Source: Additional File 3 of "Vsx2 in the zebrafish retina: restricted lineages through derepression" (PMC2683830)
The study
The authors use transgenic zebrafish to follow retinal progenitor cells and their descendants in living embryos, and ask how the homeodomain transcription factors Vsx2 and Vsx1 relate to the fates that cells take, including bipolar cells.

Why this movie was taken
It follows both reporters together in the developing retina of one live double transgenic embryo, Tg(vsx1:GFP; vsx2:dsRed), with no knockdown or overexpression described. Green is GFP driven by vsx1 regulatory regions; red is DsRed driven by vsx2 regulatory regions. Each reports promoter activity, not the protein itself. Single panel, two colours overlaid. Confocal time-lapse; the methods describe stacks about 40 µm thick with 1 µm steps, usually shown as maximum-intensity projections. The printed clock (read as h:min:s) runs from 0 to about 55 h 39 min over 225 frames, so about 15 min per frame if evenly spaced. Embryo age at the first frame is not stated. No scale bar in the frames.

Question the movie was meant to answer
Where and when is each reporter seen in the retina, do the two overlap in the same cells, and how do their levels and the cells' positions change over time?

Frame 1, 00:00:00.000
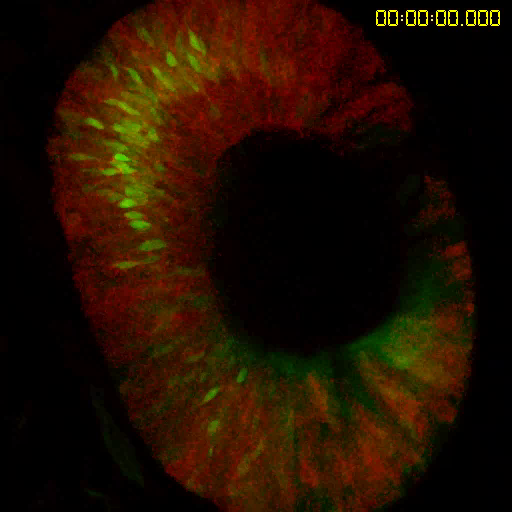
The zebrafish retina is here still a cup of radially elongated neuroepithelial cells around the unlabelled lens, with their apical ends at the outer rim and basal ends facing the lens. From other work, multipotent progenitors express Vsx2, and many lower it as they commit to ganglion, amacrine, or photoreceptor fates. Bipolar cells, the interneurons linking photoreceptors to ganglion cells, typically raise Vsx1, while some bipolar cells and Müller glia retain Vsx2. The movie asks whether both promoters are active in the same cells, and how reporter levels change as layers form.

At this point most of the retina looks progenitor-like: vsx2:DsRed spans nearly the full wall, with no clear plexiform layers. The vsx1 promoter is already unevenly active. Bright GFP marks spindle-shaped, radially aligned cells clustered mid-wall in one sector, with a few scattered elsewhere; these are probably cells entering the bipolar lineage. Fainter GFP mixes with DsRed, suggesting low-level co-expression, though projected cells may overlap in depth. The brightest GFP cells show little obvious DsRed, but strong GFP could mask it, and reporter proteins outlast promoter activity. Diffuse GFP along part of the lens-facing border may lie in basal processes, but individual cells are unresolved there.

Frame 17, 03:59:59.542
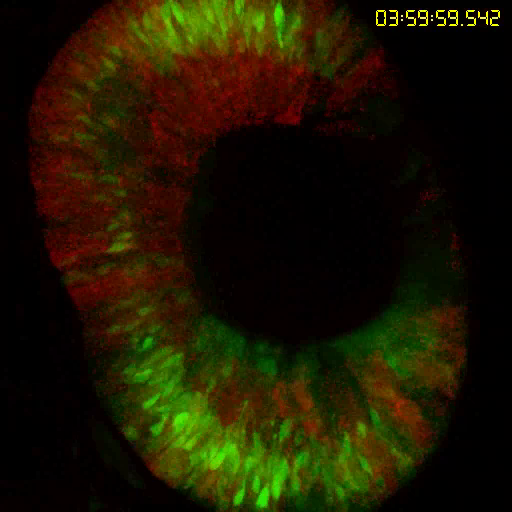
The vsx1 promoter is being strongly activated in cells progressively farther around the cup, as expected if differentiation spreads through the retina rather than starting everywhere at once. From the first sector, bright GFP extends along both flanks. Scattered spindle-shaped cells first join it, then packed groups form, especially after about 2 h 45 min. They lie mid-wall to outer-wall, and DsRed looks weaker among many of them; yellowish cells fit overlap, probably inherited DsRed plus new GFP.

The founding sector instead dims, and by the end it has lost about half its GFP, nearly all since about 2 h 30 min. Its DsRed falls over the same time by about a third, more than in the brightening flank. A joint loss of both reporters is hard to explain by vsx1 shutdown, so these cells are probably leaving the imaged depth or becoming harder to see through the tissue; dilution by division could add to it. A patch low in DsRed with faint GFP also appears basal to these cells; it could be early neuropil, but no continuous plexiform layer is visible. Bright GFP therefore cannot yet be equated with stable bipolar fate.

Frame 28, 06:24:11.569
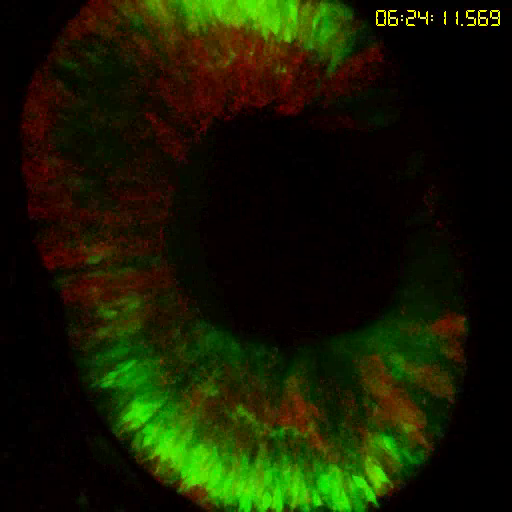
The vsx1-active cells are gathering into a nearly continuous band and appear to be sending out neurites, which makes a bipolar identity more convincing. On both flanks, separate spindle-shaped cells merge into a dense, brighter palisade of radial cells in the outer half of the wall, probably the forming bipolar layer. From about 4 h 30 min, thin, branched GFP threads sharpen basal to it, running along the wall in one flank, with a few flecks in the other. One GFP-positive soma at that level rounds up and by 5 h is replaced by branched threads, so some early neurites may belong to cells lying among them. The threads are probably bipolar axon endings marking the nascent inner plexiform layer. The weakly DsRed-positive zone between somata and threads may hold amacrine cells with leftover reporter.

The band also shifts from mixed signal towards GFP alone, consistent with falling vsx2 promoter activity, although brighter GFP could mask DsRed. The founding sector's scattered GFP cells nearly vanish while DsRed there keeps falling as well, so loss from the imaged depth remains the better reading. Its DsRed-poor patch widens without visible threads, so my suggestion of early neuropil there now looks doubtful.

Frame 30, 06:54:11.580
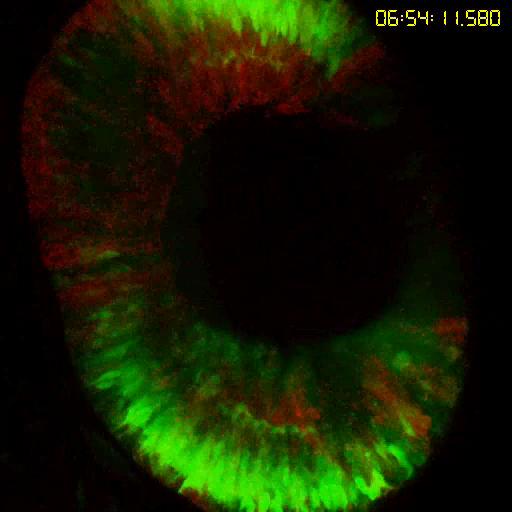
The vsx1-active cells are organising their basal neurites into a shared level, the step that turns scattered processes into a plexiform layer. In the flank that had only isolated flecks, GFP specks now line up into a thin, broken row parallel to the soma band. The opposite flank keeps its thread in the same place, and it looks slightly more continuous. Matching rows at a similar depth strengthen the case for bipolar axon endings in a nascent inner plexiform layer, although synapses cannot be seen here.

vsx2:DsRed remains on both sides of these rows, including toward the lens. Basal DsRed could be inherited by ganglion or displaced amacrine cells, or fill radial processes of progenitors or future Müller glia.

Toward one retinal margin, bright GFP cells change shape and bend, so the palisade is probably still being rearranged there. The founding sector stays nearly free of bright GFP, with no sign of recovery.

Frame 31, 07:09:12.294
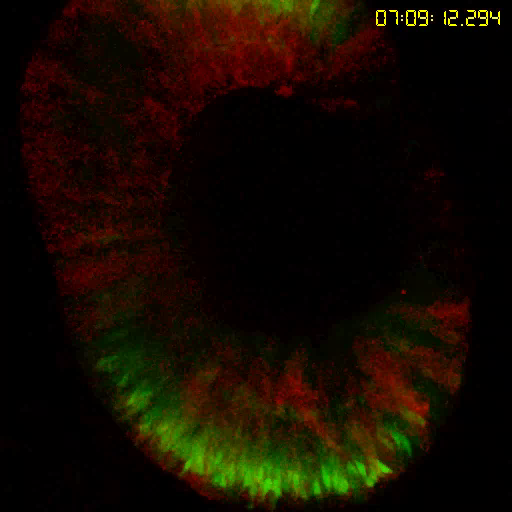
The vsx1-active cells probably did not change state in these 15 minutes. GFP falls to about 40% of its earlier level in the palisade and the fainter tissue alike, while DsRed holds almost unchanged. Promoter shutdown could not clear a stable protein this fast or this evenly, so a reset of GFP detection is more likely, and the retina also shifts in the field. The basal threads dim with everything else but stay in place in both flanks, still lined up parallel to the somata, so the neurites have not retracted.

The palisade itself persists in the outer half of the wall. With less GFP glare, individual radial somata separate, and many have a mixed GFP and DsRed signal. Vsx1-active cells therefore probably still carry vsx2:DsRed, inherited or newly made, although overlap in depth could mimic this. My earlier reading of a shift to GFP alone now looks overstated, since bright GFP was probably masking DsRed. DsRed-positive cells also show apical to parts of the band, perhaps progenitors or young photoreceptors retaining reporter.

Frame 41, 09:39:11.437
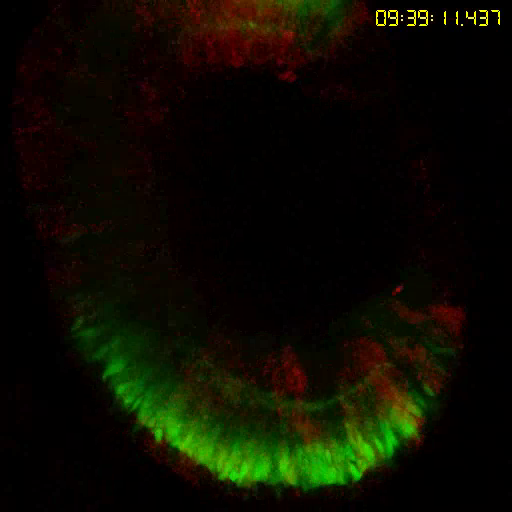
The vsx1-active cells are building a continuous inner plexiform layer. Basal to their somata, the row of GFP threads stays visible throughout, though dim, and from about 8 h 20 min it smooths into a thin arc that lengthens toward one margin. It is probably made of aligned bipolar axon endings. The nearly GFP-free gap between arc and somata fits an amacrine layer.

The arc now crosses a radial DsRed column, leaving a compact basal cluster near the lens and a fading strand apical to it. The cluster probably contains ganglion or displaced amacrine cells with inherited DsRed; the strand could be related cells or a radial process.

Elsewhere DsRed fades until about 8 h 40 min and then levels off, while the GFP palisade brightens and fills in. About a quarter of the DsRed is lost in one step at 7 h 24 min as the eye shifts, too fast for protein turnover; the slower remainder would fit falling vsx2 promoter activity, bleaching or depth change, and GFP may mask DsRed. Mixed-signal cells persist toward one margin, consistent with later differentiation there.

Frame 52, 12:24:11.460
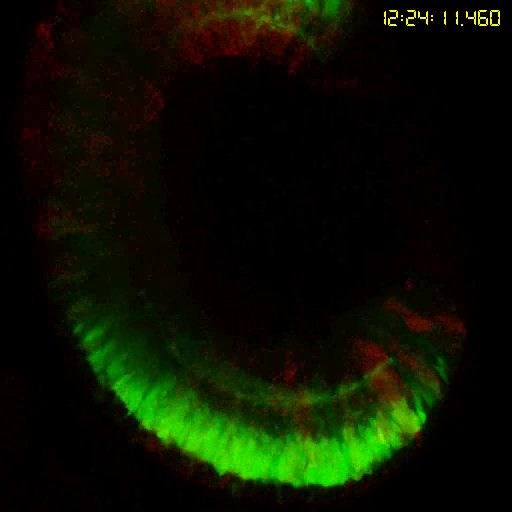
The vsx1-active cells are consolidating a bipolar layer and extending the inner plexiform layer around the cup. Their radial somata brighten and pack into a nearly unbroken palisade, while the basal GFP arc, at first confined mostly to one side, broadens and by about 11 h reaches well along the other. The opposite flank's thread also sharpens. The GFP-poor gap between arc and somata is now clear, strengthening the case for an amacrine layer there.

The compact basal DsRed cluster shrinks after about 10 h to a thin radial strand, roughly in line with DsRed apical to the arc. Ganglion or displaced amacrine cells are probably losing inherited reporter, leaving a Müller glia or late progenitor process; drift in depth could also contribute. Near one margin, elongated DsRed cells stay bright beside slender GFP cells, so uniform bleaching alone cannot explain the loss. These neighbours look largely separate, although some mixed-signal cells remain nearby.

Faint radial GFP streaks appear in the dim wall between the flanks, perhaps a weak recovery of the founding sector.

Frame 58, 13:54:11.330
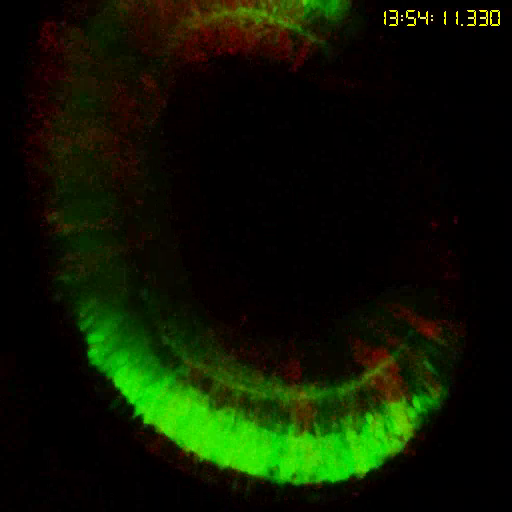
The vsx1-active cells are extending the inner plexiform layer along the wall as far as the dim sector. The GFP arc lengthens gradually there, where diffuse signal sharpens into a line from about 13 h 10 min, and the opposite flank's line also becomes clearer. Fine radial GFP streaks now cross parts of the gap between somata and arc. They are probably bipolar axons passing between amacrine cells, which would support the arc's bipolar origin.

Near one margin, a mixed-signal cell in the palisade looks rounded and set apart at about 12 h 54 min to 13 h 09 min, then gives way to smaller profiles. It might be a division, since a companion transplant movie of this study reports vsx1:GFP cells dividing apically before they become bipolar cells, but no daughters can be traced and cell rearrangement would look similar.

The basal DsRed strand broadens into a cluster again, so its earlier shrinkage was probably partly drift in depth rather than reporter loss. Faint, diffuse GFP rises in the dim wall, but DsRed also rises there, so renewed vsx1 activity remains uncertain.

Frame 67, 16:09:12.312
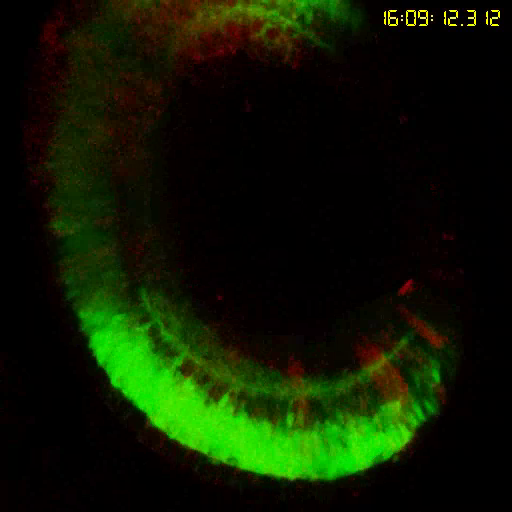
The vsx1-active cells are wiring their basal processes through the amacrine layer, and the visible inner plexiform layer now ends close to the edge of the dim sector. Next to that sector, the diffuse GFP becomes a distinct line by about 14 h 40 min and then brightens in place. Short GFP bridges join somata to this line from about 14 h 10 min, and by the end they frame rounded, GFP-free cells with faint DsRed. These are probably amacrine cells holding inherited reporter while bipolar axons squeeze between them. The bridges change form between frames, so they could be exploring neurites or somata still settling.

In the opposite flank, branched GFP threads also spread on the lens-facing side of the arc and ring rounded cells.

In the dim wall, GFP gradually fills the outer part up to a fairly sharp basal edge in line with the palisade. GFP rises over the same hours in the flanks too, and this was the first sector to show vsx1 activity, so a bipolar layer seen poorly there is at least as likely as late vsx1 activity.

Compact DsRed-positive bodies begin to come and go among the neurons and beside the lens from about 14 h 40 min. Near the margin, radial DsRed cells persist beside GFP cells, still largely separate.

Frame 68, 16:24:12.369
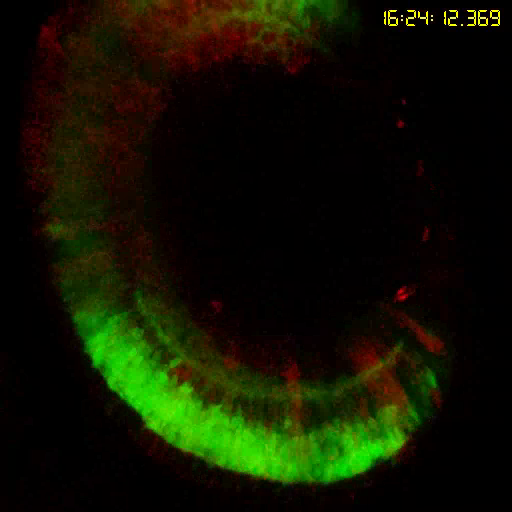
The retinal cells probably did not change fate in these 15 minutes. GFP falls by about a quarter, in similar proportion in the palisade, arc and dim wall, while DsRed rises almost everywhere, too fast and too general for promoter switching. A change of gain or imaged depth, with a small shift of the eye, fits better. The softer GFP bridges are therefore not evidence of axon retraction.

The weaker GFP does make the DsRed cells clearer. A thin radial strand now runs continuously from a swollen basal end near the lens, across the inner plexiform layer and amacrine gap, into the palisade. That shape favours a Müller glia or late progenitor over separate ganglion and amacrine cells, although overlap in depth could imitate it. A rounded, probably amacrine cell beside the palisade also shows clearer DsRed, probably inherited.

The dim wall loses about the same share of GFP as the rest of the retina, so this step says little about vsx1 activity there.

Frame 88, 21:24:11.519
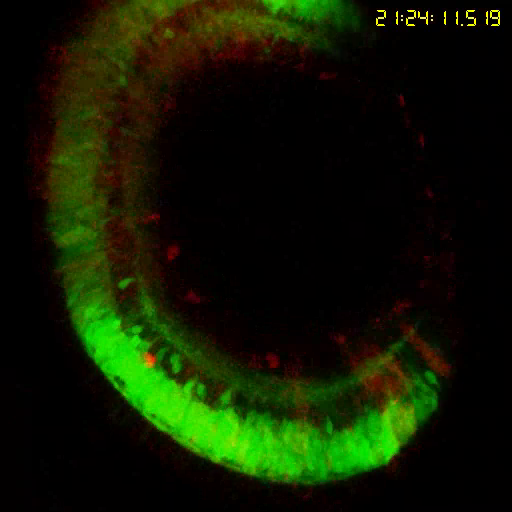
The vsx1-active cells are sharpening the bipolar layer on both faces, and the same layers come into view in the dim sector. There, GFP more than doubles over five hours, resolving into radial somata with a sharp basal edge, a DsRed-tinged amacrine zone and a faint plexiform line. DsRed rises there too while it falls in the flank, so the sector is probably also coming into better view; late vsx1 activity is not established, but a layered bipolar band there now is.

At the basal face, rounded or teardrop GFP-positive somata separate from the palisade and sit among amacrine cells, probably as displaced bipolar cells; some earlier "bridges" were likely these cells. At the outer face, flattened unlabelled gaps appear from about 19 h, edged by a thin GFP line. These are probably horizontal cells, with bipolar dendrites forming the outer plexiform layer.

The radial DsRed strand fades, but mixed-signal cells persist near the margin. Bright DsRed bodies appear in turn at the palisade's inner face, in the amacrine zone, at the plexiform arc and at the palisade again, so my amacrine assignment looks doubtful. Wandering phagocytes fit better: in other zebrafish, microglial precursors gather around the lens and then enter the retina near the emerging plexiform layer (PMC8651297).

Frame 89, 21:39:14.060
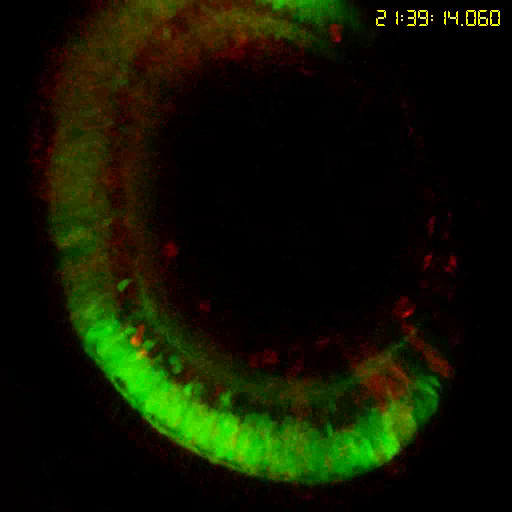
A mobile cell, rather than a settled amacrine neuron, best explains the bright DsRed body at the palisade's inner face. In 15 minutes, one compact body is replaced by a branched or elongated profile farther along the same border, with a small piece trailing behind, while the teardrop vsx1-positive cell nearby stays put. That strengthens the phagocyte reading: a microglia could be carrying DsRed from engulfed cells. Its mixed signal may be ingested GFP or overlap with bipolar cells, and separate dying fragments remain possible.

DsRed-positive bodies around the lens also change position and number, including where no retinal wall is visible, so they are probably cells in or along hyaloid vessels rather than ganglion cells.

The bipolar layer itself holds. GFP drops by about a quarter in similar proportion across flank and dim sector while the cell pattern and DsRed stay as they were, which fits a change of GFP detection better than cell loss; the fainter displaced somata need not be dying. The flattened gaps and thin outer GFP line persist, which supports horizontal cells and a forming outer plexiform layer.

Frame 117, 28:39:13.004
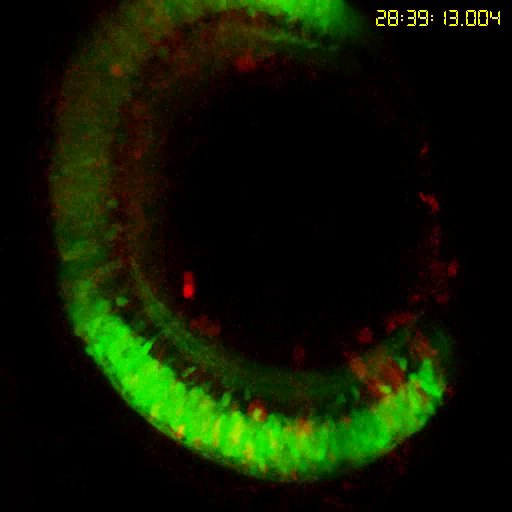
The vsx1-active cells have settled into layers and are now refining their connections, while differences between neighbours emerge. Several teardrop somata stay among the probable amacrine cells for hours, which favours displaced bipolar cells over passing migrants. From about 25 h, a tapered process from the palisade's inner face crosses to the plexiform arc, probably an axon. The arc broadens, and fine parallel lines in parts of it may be the first sublayers.

Radial mixed-signal columns stand out increasingly beside GFP-only neighbours, and many now keep their places for hours. Inherited DsRed should fade by dilution and turnover, so continued vsx2 promoter activity is likely. From other work, vsx1 and vsx2 mark complementary bipolar subsets, with vsx2 also in Müller cells (PMC10212559), so these may be vsx2 cells lying over or under GFP cells rather than cells using both promoters.

Large, rounded DsRed bodies appear at changing places in the amacrine zone. The last one, at the palisade's inner face, seems to surround a GFP-positive core. A displaced vsx1-positive soma had stood at that spot for more than an hour, so the body is probably lying over or around a living cell rather than holding an engulfed fragment. Near the margin, DsRed-rich cells persist as bright GFP cells fill in alongside them, consistent with continuing differentiation there.

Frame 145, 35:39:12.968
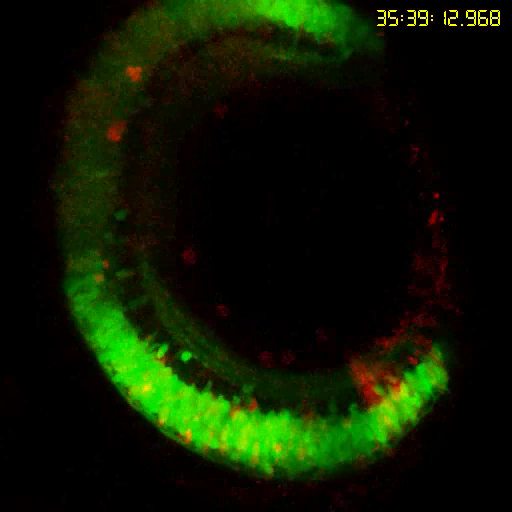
The bipolar layer is now largely stable, while mobile DsRed cells enter from the lens side and work among the amacrine cells. One rounded body can be followed between about 31 h 24 min and 32 h 24 min: it lies on the lens side, nears the plexiform arc, stretches across it and then rounds up in the amacrine zone. This is the movement expected of a microglial precursor, which in other zebrafish passes from the lens space into the retina (PMC8651297).

Another body repeatedly meets displaced vsx1-positive somata. It seems to enclose one at about 31 h 39 min to 32 h 09 min, the teardrop soma at about 32 h 54 min, and the first again at 33 h 54 min; at 33 h 24 min that soma curves against it. Each soma is free and bright again within an hour, and the earlier GFP-positive core also proved to be a surviving soma. Either the body lies over these cells or it wraps and releases them, and neither is visible engulfment.

DsRed fades in the dim sector, as expected of inherited reporter being lost, though GFP dips a little there too. By contrast, mixed-signal cells grow more distinct within the palisade, including near its outer face, strengthening the case for lasting vsx2 promoter activity in some bipolar cells or overlapping Müller glia. DsRed-rich radial cells also remain near the margin, consistent with ongoing production of neurons there.

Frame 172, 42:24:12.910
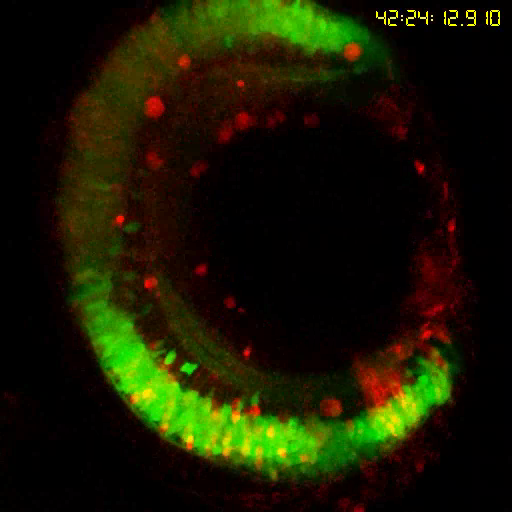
The bipolar layer holds two reporter classes in fixed places, but its sudden colour change is mostly not biological. At 38 h 24 min DsRed jumps about 1.7-fold in the flank and 2-fold in the dim sector within one frame while GFP is unchanged, so detection of DsRed was probably raised; signal outside the retina brightens too. The discrete mixed-signal somata, many lined up near the outer face and others deeper, were already there in the same places before the jump, beside neighbours that look GFP-only. Their persistence still favours lasting vsx2 promoter activity in settled cells. They are no brighter or dimmer in GFP than their surroundings, so they could be vsx2 bipolar cells among vsx1 cells, seen in one projection, rather than cells with both promoters active; Müller glia usually lie deeper and fit the outer row less well.

A few DsRed-rich bodies at the palisade's inner face now hold roughly the same places for hours, so I was wrong to treat all such bodies as mobile; these could be Müller glia. Elsewhere, rounded bodies multiply and change places, consistent with phagocytes. The rounded displaced vsx1-positive soma becomes angular and persists, arguing against early death.

Near the margin, the DsRed wedge and the mixed-signal palisade cells beside it brighten with the same jump, so younger cells gaining vsx2 activity cannot be inferred.

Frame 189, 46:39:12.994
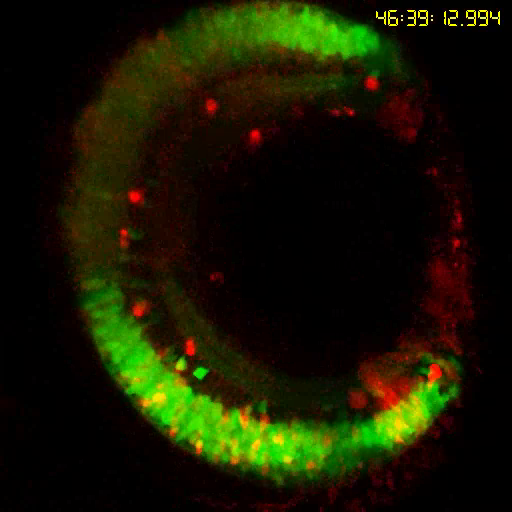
The bipolar layer is now essentially fixed, while mobile DsRed cells keep moving through the amacrine zone. Mixed-signal somata hold their places relative to GFP-only neighbours for over four hours, as do slender DsRed-rich profiles at the palisade's inner face. Such stability suits settled cells, either bipolar cells with lasting vsx2 promoter activity or, at the inner face, Müller glia.

By contrast, a large DsRed body lies in the amacrine zone near 44 h 39 min, and an elongated one lies beside the angular displaced soma half an hour later. A body partly covers that soma at 45 h 24 min and is clear of it 15 minutes later; by the end another lies against the teardrop soma. These are probably wandering phagocytes, but the gaps prevent tracing one cell. The angular soma survives these visits unchanged, with almost no DsRed before or after, so contact leaves no lasting reporter in it. The teardrop soma is mixed-signal throughout, with steady GFP and DsRed that fluctuates without a clear trend, so a lasting vsx2 signal or overlap with a neighbouring cell could explain it.

Near the margin, DsRed-rich and GFP cells curl around dark gaps by the end, suggesting local rearrangement or a depth change.

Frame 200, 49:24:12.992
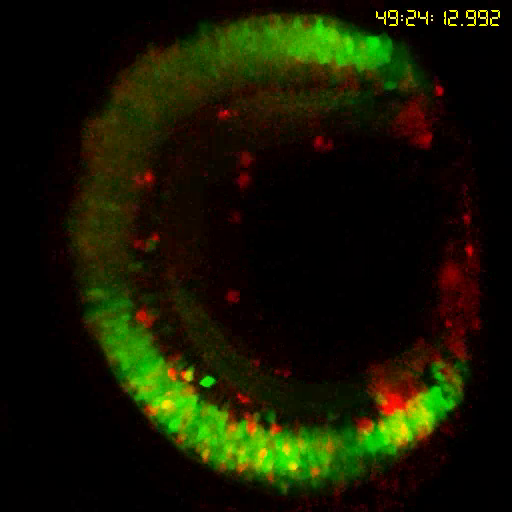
Mobile DsRed-positive cells are still patrolling the fixed retina, both along the lens-facing border and among the amacrine cells. One rests beside the lens for about 1.5 h, then stretches, and by the end fainter bodies lie farther along that border. Another profile lengthens, rounds up and becomes lobed. This stop-and-go behaviour, with shape change, suits macrophages crawling along hyaloid vessels or the lens surface better than cells carried by blood flow, though no marker identifies them.

Near one margin, a round body appears at about 48 h 09 min, lies beside a small displaced vsx1-positive soma by 48 h 54 min, then disappears while that soma stays. In the opposite flank, a body changes sides around the teardrop soma, yet both displaced somata survive. Repeated contact without loss suggests probable microglia survey living neurons without engulfing them.

The mixed-signal bipolar-layer cells keep their places. DsRed also persists at both margins, consistent with ciliary marginal zone progenitors keeping vsx2 promoter activity.

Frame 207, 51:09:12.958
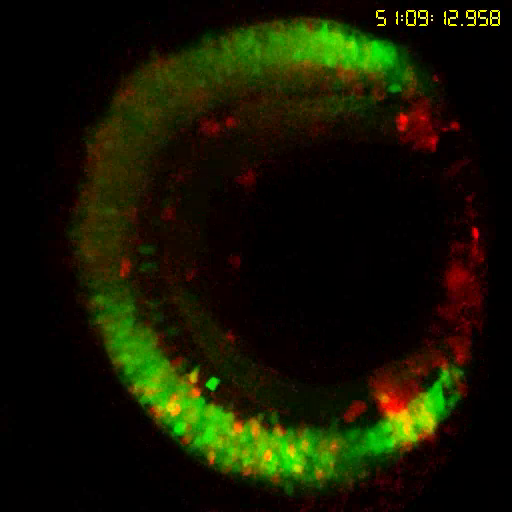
Mobile DsRed-positive cells keep circulating among settled neurons without visibly removing them. At about 49 h 39 min, several rounded bodies cluster around the teardrop and angular displaced vsx1-positive somata. One remains near the teardrop 15 minutes later and by 50 h 09 min they have gone, yet both somata persist. Near one margin, a rounded body at the palisade's inner face lies farther into the amacrine zone by 50 h 54 min, then looks elongated or lobed at the end. Such shape change suits a crawling microglial cell better than a drifting fragment, although several bodies nearby prevent certain tracing.

The teardrop soma looks greener in GFP at 49 h 54 min, then mixed again. Swings this fast favour overlap with a neighbouring DsRed profile over a change in its own vsx2 promoter activity.

In the dim sector, two small, weakly GFP-positive profiles are clearer among the amacrine cells, perhaps more displaced bipolar cells. The bipolar layer and its mixed-signal cells stay in place.

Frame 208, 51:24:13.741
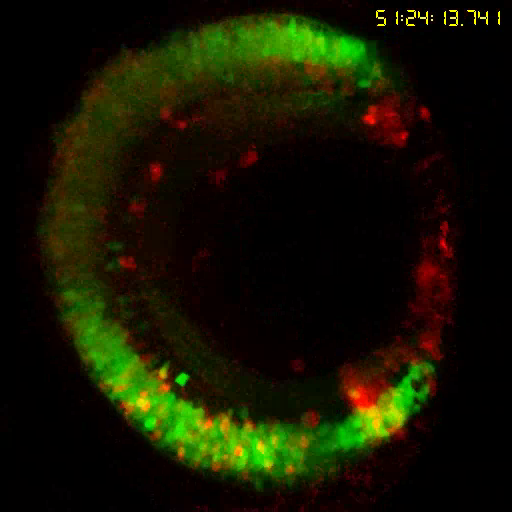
The settled retinal neurons hold their arrangement while the mobile DsRed-positive cells redistribute among them. The whole eye shifts, but the bipolar layer, its mixed-signal cells and the teardrop and angular displaced somata keep their relative positions, so this is not neuronal migration.

Against that fixed framework, the elongated body in the amacrine zone near one margin is replaced by a rounder one touching the palisade's inner face. If it is the same cell, it turned back toward the bipolar layer and rounded up, as a surveying microglial cell might. In the dim sector, the body at the palisade's inner face is gone, and a similar one lies just basal to the two small GFP-positive profiles. Both profiles remain, so any passage left them intact, although 15-minute gaps prevent tracing. Other bodies appear along the lens-facing border while some neighbours stay put, fitting independent crawling rather than shared drift.

At the margin, GFP cells ring a rounded dark gap more clearly, perhaps around an unlabelled cell; a small depth change could also explain it.

